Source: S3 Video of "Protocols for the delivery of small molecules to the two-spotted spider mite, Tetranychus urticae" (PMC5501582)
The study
The authors set up methods for getting small molecules into spider mites (artificial diet, leaf coating and soaking), and for preparing mites synchronized in development. The artificial diet contains wheat germ, casein, amino acids, vitamins, salts, glucose and cholesterol, and is offered in small Parafilm hemispheres in place of bean leaves.

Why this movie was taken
It is part of testing how the artificial diet serves mites as their food. Two live mites of the London reference strain are filmed together in a single magnified colour view: a newly molted adult male grown on the artificial diet and a newly emerged adult female reared on bean. According to the paper, females are bigger than males and have a rounded posterior end. No dye or fluorescent marker is mentioned for this movie. Frame interval, playback speed, scale and the surface the mites stand on are not stated; there is no printed clock or scale bar.

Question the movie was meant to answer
How does an adult male raised on the artificial diet behave with a newly emerged bean-reared female?

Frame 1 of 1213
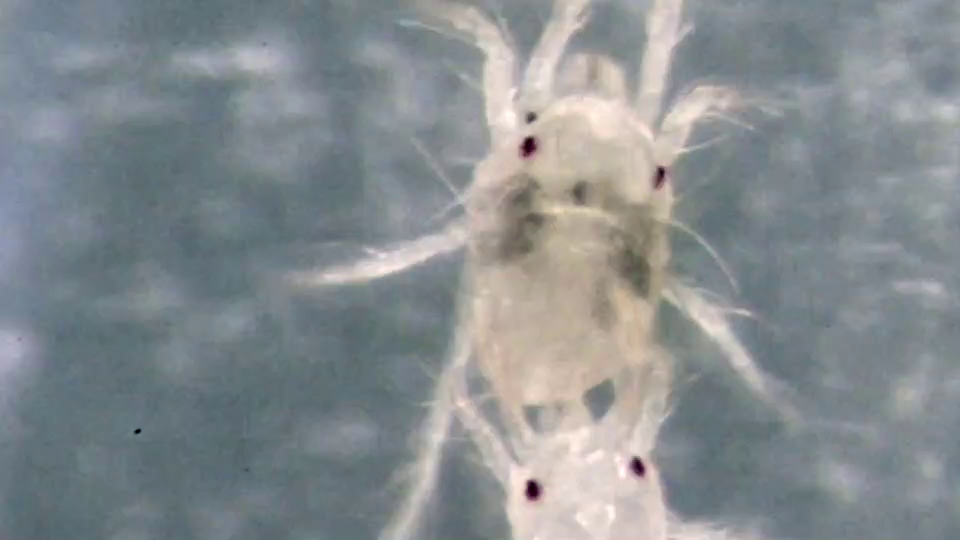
Two adult spider mites are in close contact, with one reaching from behind onto the other's rear, as expected early in courtship or mounting. The front animal is probably the bean-reared female. Her body is the broader one in view, and the dark patches on either side of it are probably midgut contents from feeding on leaf cells, seen through translucent cuticle. The mite behind her is probably the diet-grown male: its visible front half is paler, which would fit food without chlorophyll, although its abdomen is out of view and cannot confirm its sex. Both carry the dark red eyespots that mark the head end, so they face the same way, and the rear mite's forelegs lie along both sides of her tapering hind end.

In this species, males are haploid and come from unfertilised eggs, while daughters need sperm. Males are known to guard females before their final moult, then slip beneath a newly emerged one and curl the abdomen upward to insert the aedeagus. Leg and palp sensilla probably guide this by touch and chemical cues.

The test is whether a male raised without leaf tissue can still recognise, hold and mate with a female. Contact is established here, but genital coupling is not visible, and a single frame cannot show whether she is resisting or walking.

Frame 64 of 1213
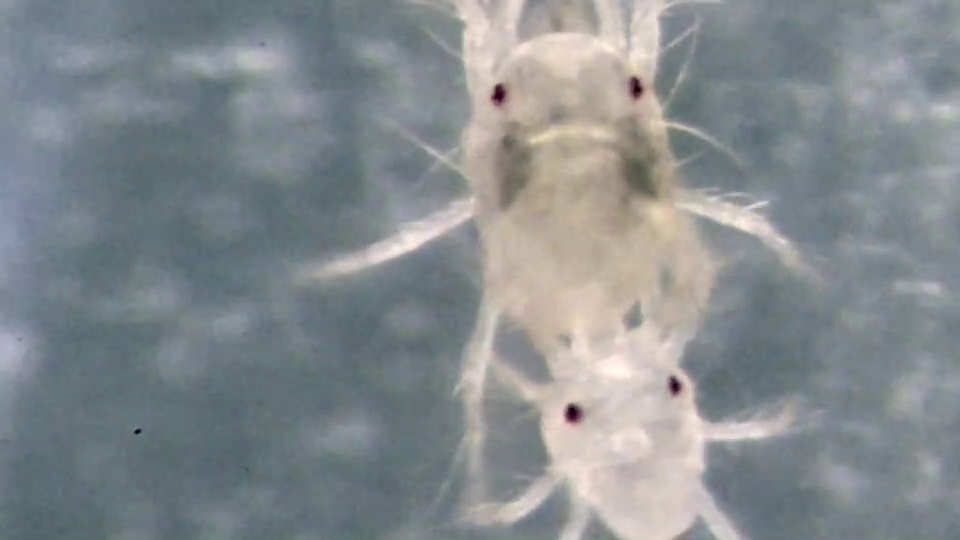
The male follows the female and closes in on her, still at the contact stage rather than mating. She creeps forward early in the interval, stepping one leg on her flank forward while the opposite one stays planted, then nearly stops. He keeps advancing after she slows, so the gap between his head and her hind end shrinks and his palps and mouthparts now appear to press against it. His forelegs still embrace her flanks, and late on he swings his body sideways, out of line with hers.

This suggests he is tracking her by touch, and probably by chemical cues at her cuticle, to find a position from which to slide beneath her. Her short walk could be mild avoidance or ordinary locomotion, but she does not break away.

More of his body is now in view: it is smaller, narrower and lacks the dark gut patches she has, which strengthens the identification as the diet-grown male. No upward-curled abdomen or genital coupling is visible.

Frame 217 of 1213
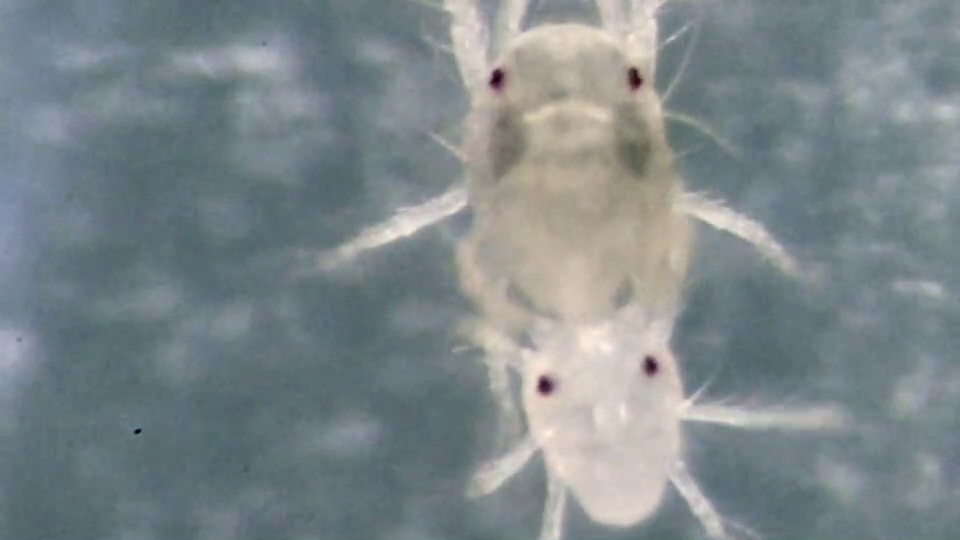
The male stays in contact with the female and probes her with his legs as he adjusts his position behind her, but he has not slid beneath her. She mostly holds her place with her side legs planted, pivoting slightly before a small forward shift late in the interval. He edges up to keep his mouthparts and forelegs against her hind end. Midway he rolls his body, bringing one eyespot to his edge and the other toward his midline. While rolled he lifts and waves a side leg, then lays its tip against the foot of her planted side leg for several frames. He then draws that leg back, levels out and moves more into line with her.

The leg contact is probably touch or chemical sampling of her, though he could be seeking a foothold; she does not move that foot away. Rolling probably helps him fit his forebody under her abdomen, or simply braces him. Her stillness would ease this, but does not prove receptivity.

His whole trunk is now visible, with a narrow abdomen extended behind him rather than curled up, so copulation has not begun in this view. Her hind end now looks rounded, supporting her sex; its earlier taper probably came partly from overlapping legs.

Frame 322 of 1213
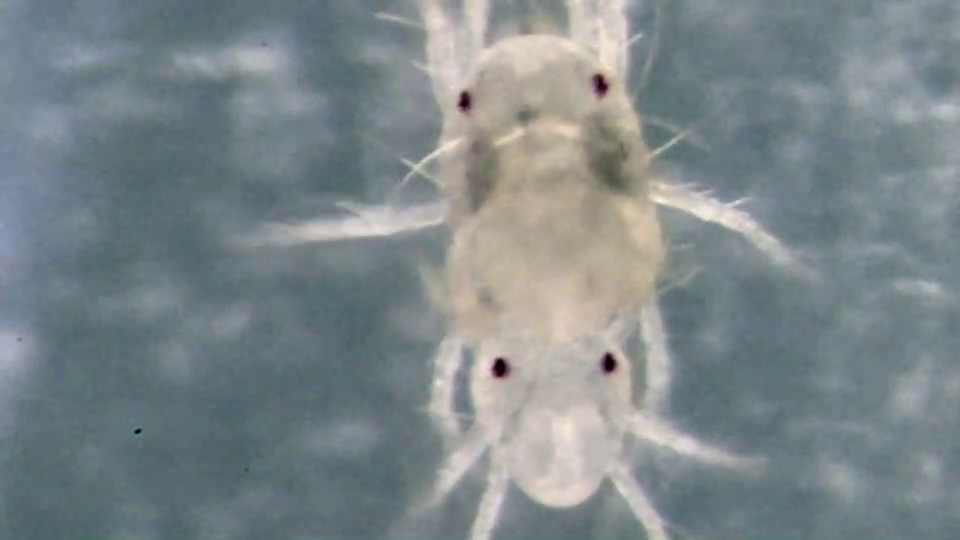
The male is now working his front end beneath the female, the position from which mating is known to start. He edges forward early, and his mouthparts, exposed at her hind margin before, slip mostly out of sight under it. He then levels out and comes into line with her, swinging the outstretched side leg backward. Late on, both mites shift slightly backward together and she steps one side leg, but she does not pull away.

His abdomen, a smooth taper before, becomes a shorter, rounder lobe set off from his forebody, with a pale midline streak. This is probably the start of the upward arching that brings the aedeagus toward her genital opening, though tilting could look similar from above. Coupling is not visible.

A correction: the limbs beside his head in this view run back from her flanks, so they are probably her hind legs straddling him, and some I called his forelegs may have been hers.

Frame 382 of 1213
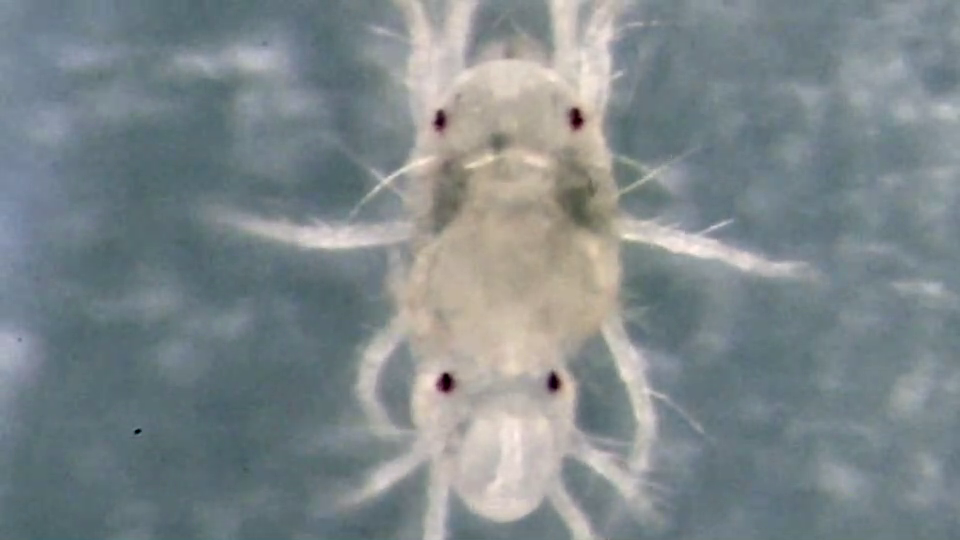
The male has come into line with the female and keeps his abdomen bunched up, so he is probably still aligning for copulation rather than already coupled. He first twists, bringing one eyespot ahead of the other and setting his abdomen off-centre. He then levels out, and both mites swing sideways together, fastest late in the interval, so he ends at about the same place under her as he began. She eases backward over planted side legs slightly more than he retreats, so the pair closes up a little. Her hind legs bow outward around him, which makes room and could be accommodation, though it could also be simple rebalancing.

His abdomen now shows a crisp front margin set off from his forebody, strengthening the case that it is arching upward; that margin may be the upturned tip, with the bend behind it. The sharper midline streak is probably pale waste (guanine) in his posterior midgut, which in this species runs along the dorsal midline (PMC6142783), not the aedeagus. A clear gap separates the front margin from her hind end, so no genital contact is visible.

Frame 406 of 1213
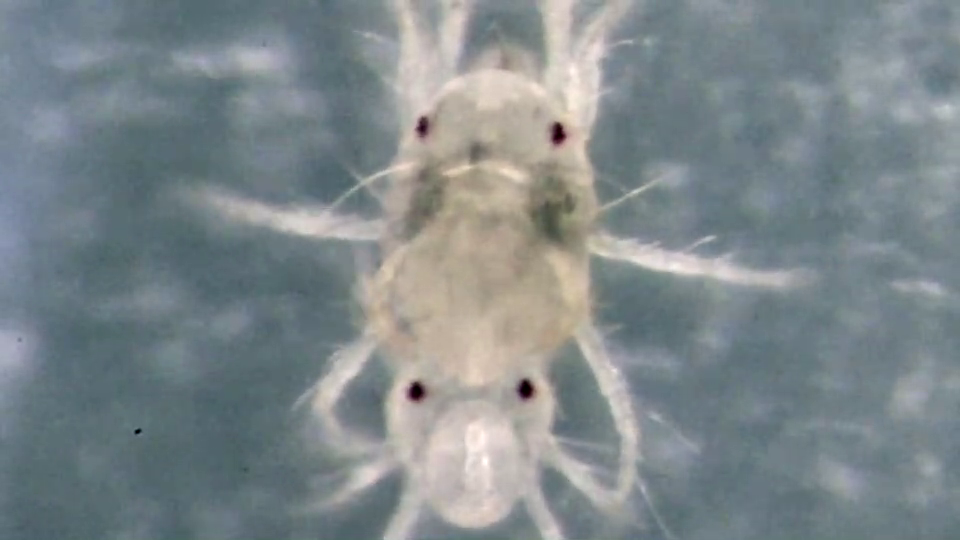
The male is now bringing his abdomen further up and forward over his own back, the movement that would carry the aedeagus toward the female's genital opening. His abdomen holds steady through most of the interval, then quickly rises late on, so its rounded front margin slides forward almost level with his eyespots, narrowing the gap to the female's hind end. Because his eyespots stay close to her hind margin, this is abdominal flexion more than a change in how far he lies beneath her. The pale streak straightens and shortens as the abdomen bends, fitting gut contents seen through a tilting body wall.

The pair sways and backs up together, with the female pivoting over her planted side legs. She neither walks off nor breaks contact, which is compatible with acceptance but does not prove it.

The leading margin is probably his upturned tip and the rear edge the bend. A gap remains, so coupling is not yet shown.

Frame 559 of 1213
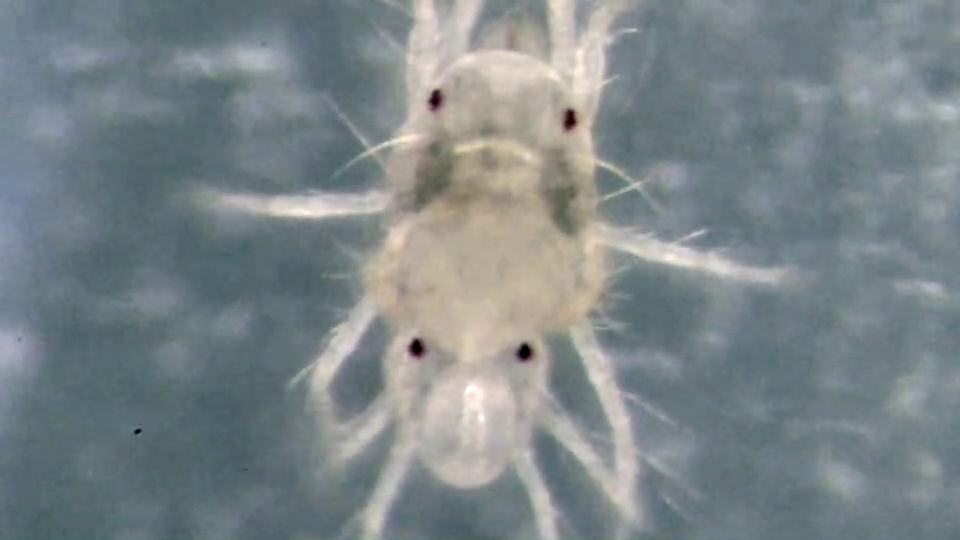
The male has slid a little further beneath the female while keeping his abdomen raised, but he is still aligning, and coupling is not yet visible. The pair first sways nearly in place. Then both creep forward, with her body moving over side legs whose tips stay planted. He advances slightly more than she does, so her tapered hind tip, ahead of his eyespots before, now reaches just behind them. Staying with her as she moves probably depends on continuous touch cues from his forebody under her abdomen.

During this advance he tilts briefly: one eyespot resolves into two adjoining spots, seen from a new angle, a clear area opens beside his abdomen on that side, and both then recover. A limb tip, probably his foreleg, pokes out at her flank at about the same time, so he may be shifting his hold as he moves up.

His abdomen has not kept rising: its front margin settles slightly back from his eyespots and the lobe looks shorter and rounder. This could be partial lowering of the tip or a steeper, foreshortened posture. A narrow gap to her hind tip persists, and her genital opening lies hidden on her underside. Her hind legs still straddle him and she does not break away.

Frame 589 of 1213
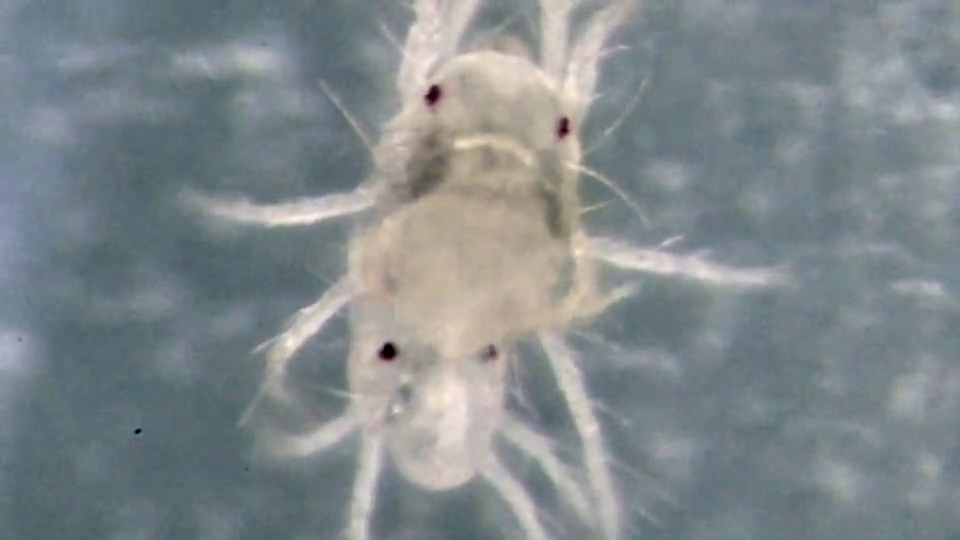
The male has brought his abdomen up to the female's hind tip, and this is the best evidence so far that genital contact is beginning. The pair edges forward slightly, then the narrow gap that had separated them closes. By the end, the pale midline of his abdomen runs almost without a break into her tapered tip. He probably flexes the abdomen further with his body-wall muscles and internal fluid pressure, bringing the aedeagus toward her opening. Overlap seen from above could mimic contact, and neither insertion nor sperm transfer can be seen.

He also rolls as the gap closes: one eyespot fades, and a clear, glossy area opens beside his abdomen on the other side. She tilts and swings her hind end sideways over her planted side legs, so the pair may be aligning together. A limb tip shows briefly at one of her flanks, then another at the opposite flank late on; these are probably his forelegs gripping her from below. She does not walk off.

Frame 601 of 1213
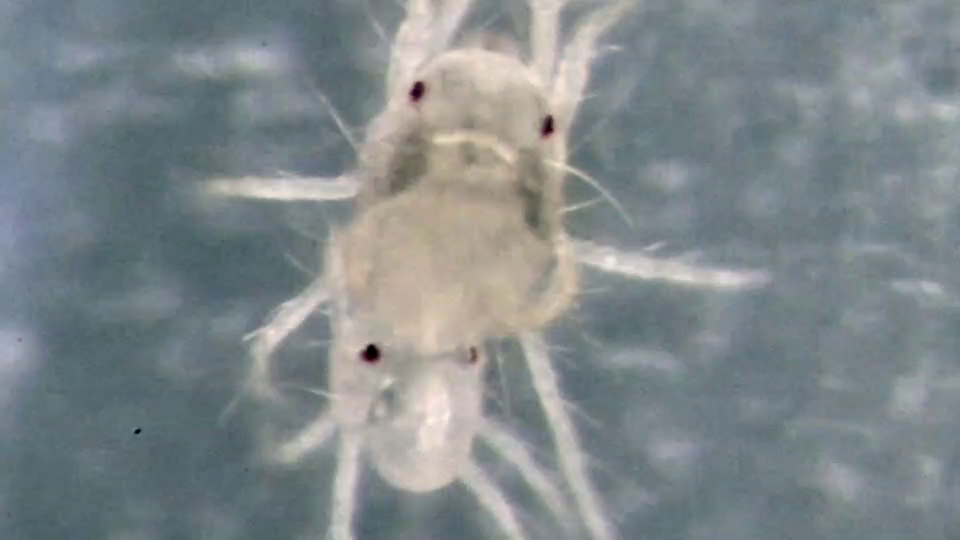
The male and female sway sideways together as one unit, still joined in the mating posture, but the apparent meeting of his abdomen with her hind tip does not hold. A thin dark line reopens between her tapered tip and the front edge of his raised abdomen, clearest at the end, as she eases very slightly forward while he barely advances. This weakens my earlier reading that genital contact was beginning; the join may have been brief contact or simple overlap, and her genital opening remains hidden.

The limb tip at her flank, probably his foreleg, slides back out of sight under her body before the gap becomes clear, so he may be shifting his grip from below. His fainter eyespot narrows to a sliver, which fits a slight further roll, though her overlying edge could also mask it. His abdomen stays raised and she does not walk off, so he is probably still making fine adjustments toward coupling.

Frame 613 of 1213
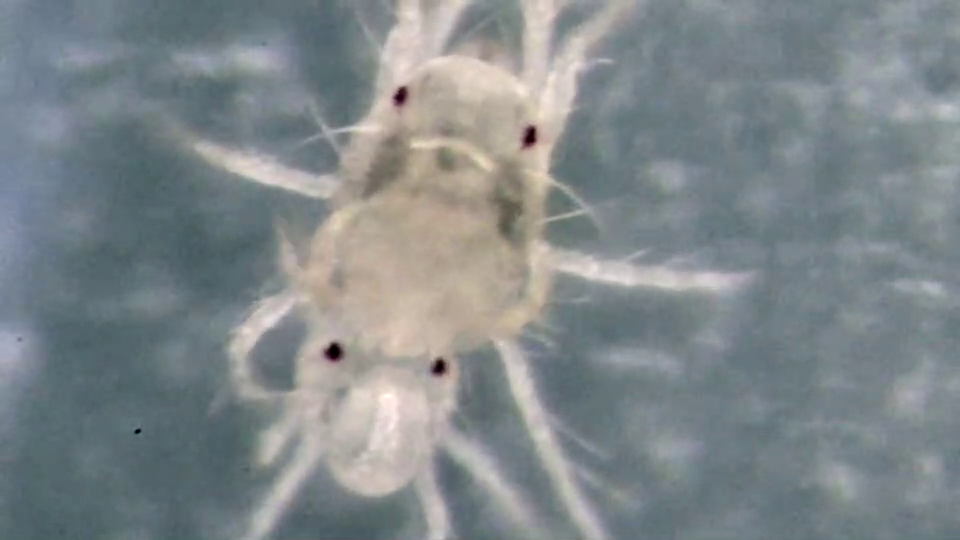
The male rolls back level beneath the female and starts to swing his body toward line with hers, so he is still aligning rather than visibly coupled. The pair first drifts sideways together while she steps one side leg forward. The levelling then comes quickly, midway through: his masked eyespot returns to full size, the glossy area beside his abdomen closes, and his abdomen sits centrally between his eyespots. The angle between their bodies narrows from about 15 to 9 degrees, so the turn is only part done. His hindquarters swing sideways more than her head does, and he re-places his hind legs, probably pushing against the surface to make the turn.

A limb tip emerges again at her flank as he levels, probably his foreleg renewing its grip from below. Levelling may bring his raised abdomen square to her midline, which would help the aedeagus meet her opening. A thin dark gap still separates his abdomen from her hind tip, and nothing shows insertion. Her side legs hold the pair steady and she does not walk off.

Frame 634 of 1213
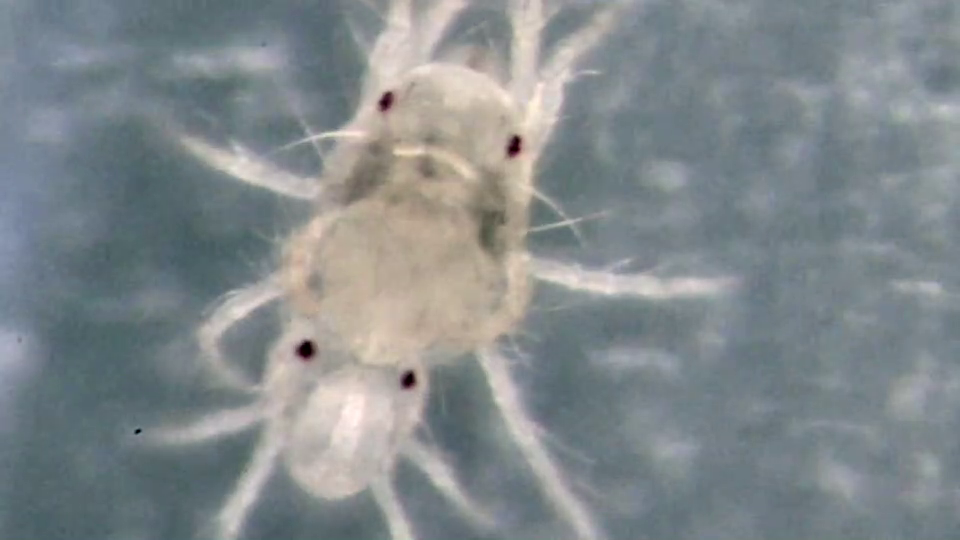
The male is still fine-tuning his mating posture. He pivots beneath the female until his eyespots run nearly parallel to hers, within about 3 degrees, completing the turn he had begun.

The turn starts quickly, as one of his side legs, tucked backward at first, swings out and plants wide. It stays there while he finishes turning more slowly, so it probably serves as a brace. The limb tip at her flank, probably his foreleg, first reaches further out and then slips back out of view, so he may be changing grip as he turns. The female sways sideways with him over side legs whose tips hardly shift, and does not walk off.

Better alignment has not brought visible coupling. His abdomen stays raised and the gap to her hind tip looks slightly narrower, but her tip now lies to one side of his abdominal midline. He has probably matched her angle without yet centring on her genital opening, although that opening is hidden from above.

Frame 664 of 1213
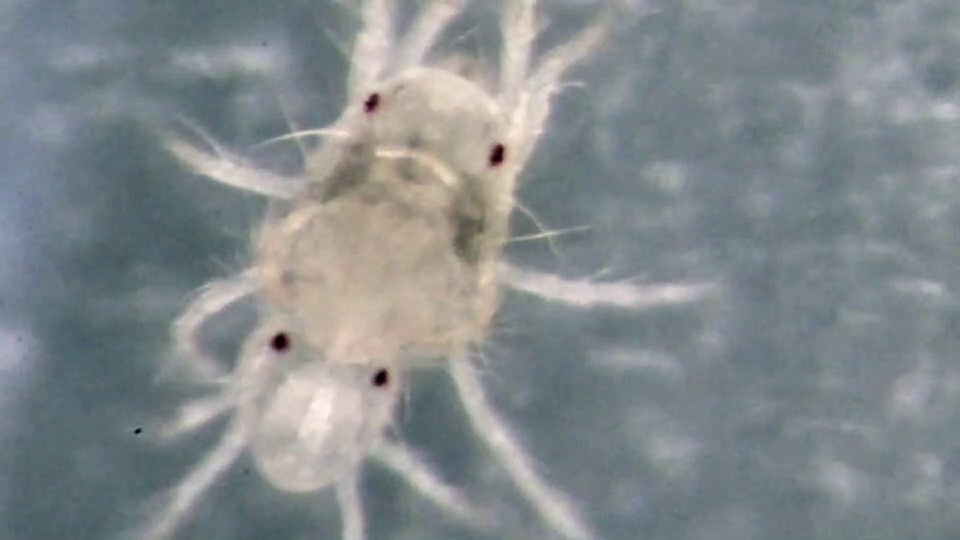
The mites swing sideways as one linked pair, the male holding the angle he had reached and the female's hind end moving with him. Her hind end moves further than her head, and the two bodies turn by about the same small amount, so he is probably keeping the match by touch rather than making a new alignment.

A limb tip, probably his foreleg, briefly reaches out along her flank and withdraws early on. Midway he re-places one hind leg wider, and most of the sideways shift follows, with one of his side legs folding as his body moves toward its almost stationary foot. This probably gives him a broader base for pushing up against her from below.

His abdomen stays raised, its pale midline streak tilting along with his body. He edges slightly further under her, yet her hind tip still lies to one side of his midline, and a narrow margin remains between them. Genital coupling is therefore still not visible. She does not walk off.

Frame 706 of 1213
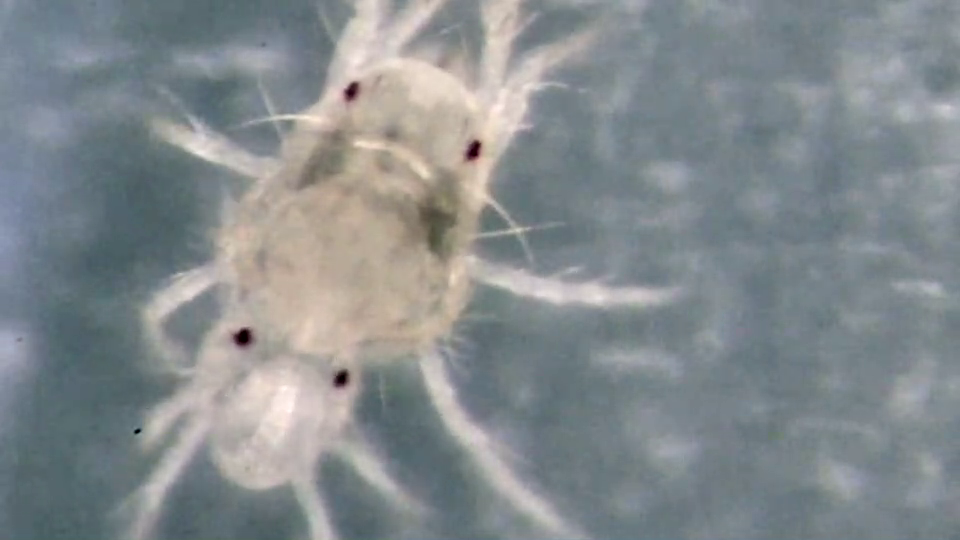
The male repeats his roll-and-level movement beneath the female, so he is probably still probing for a fit rather than locked in genital coupling. As he rolls, the eyespot on one side shrinks, a glossy area opens beside his abdomen on the other, and the pale streak in it bends. This suggests that he twists his abdomen as well as tilting his body. Its front margin comes close against her hind tip. At the end she shifts forward faster than he follows, he levels out, the streak straightens and a dark gap widens between them again. The same sequence accompanied his earlier near-contact, which supports repeated attempts, although small twists could also occur during coupling hidden from above.

Midway he draws one hind leg inward. The pair's sideways swing then quickens, with her hind end moving further than her head and his body turning to match. One of her side legs shifts along with her body late on, so she is re-placing or sliding that foot, not just swaying over it, yet she does not break away. Insertion remains unseen.

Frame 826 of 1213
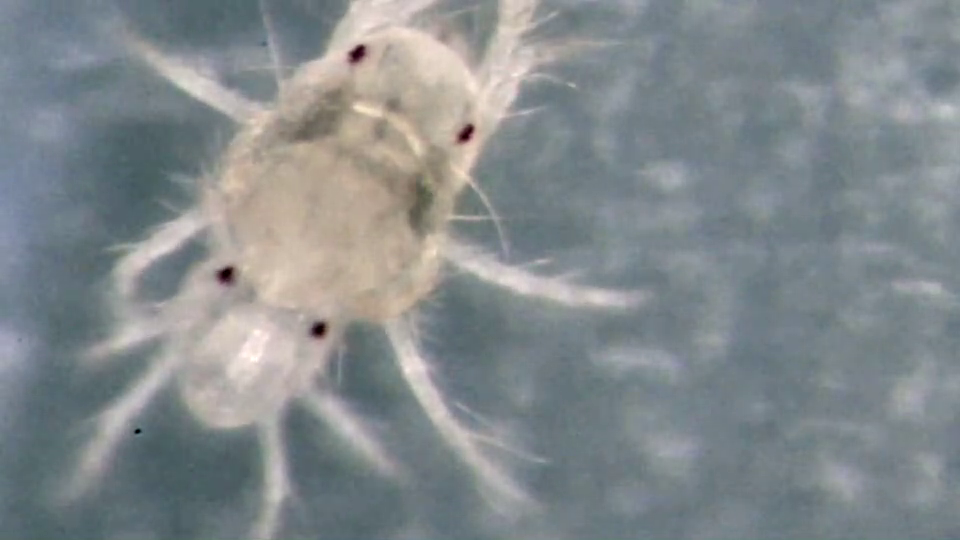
The pair creeps forward while turning, and the male stays beneath the female throughout, keeping the mating posture as she starts to move. She re-places one hind leg and reaches a foreleg forward. He turns by nearly the same angle as she does and regains the ground he had lost, slipping slightly further under her. He is therefore following her closely, probably through touch cues from her underside, rather than being left behind.

Early on he swings a side leg, tucked backward before, out to the side, probably as a brace. A brief roll follows: one eyespot fades and his abdomen tilts, then both recover. This further roll-and-level cycle, tilted the same way as the ones before, fits continued probing or small thrusts, which cannot be told apart from above.

Afterwards his abdomen stays raised and compact, with its pale streak shorter than at the start, suggesting slightly steeper flexion. A narrow margin still separates it from her hind end, so coupling remains unproven. Her steps are too slow to look like escape, though they do not establish acceptance.

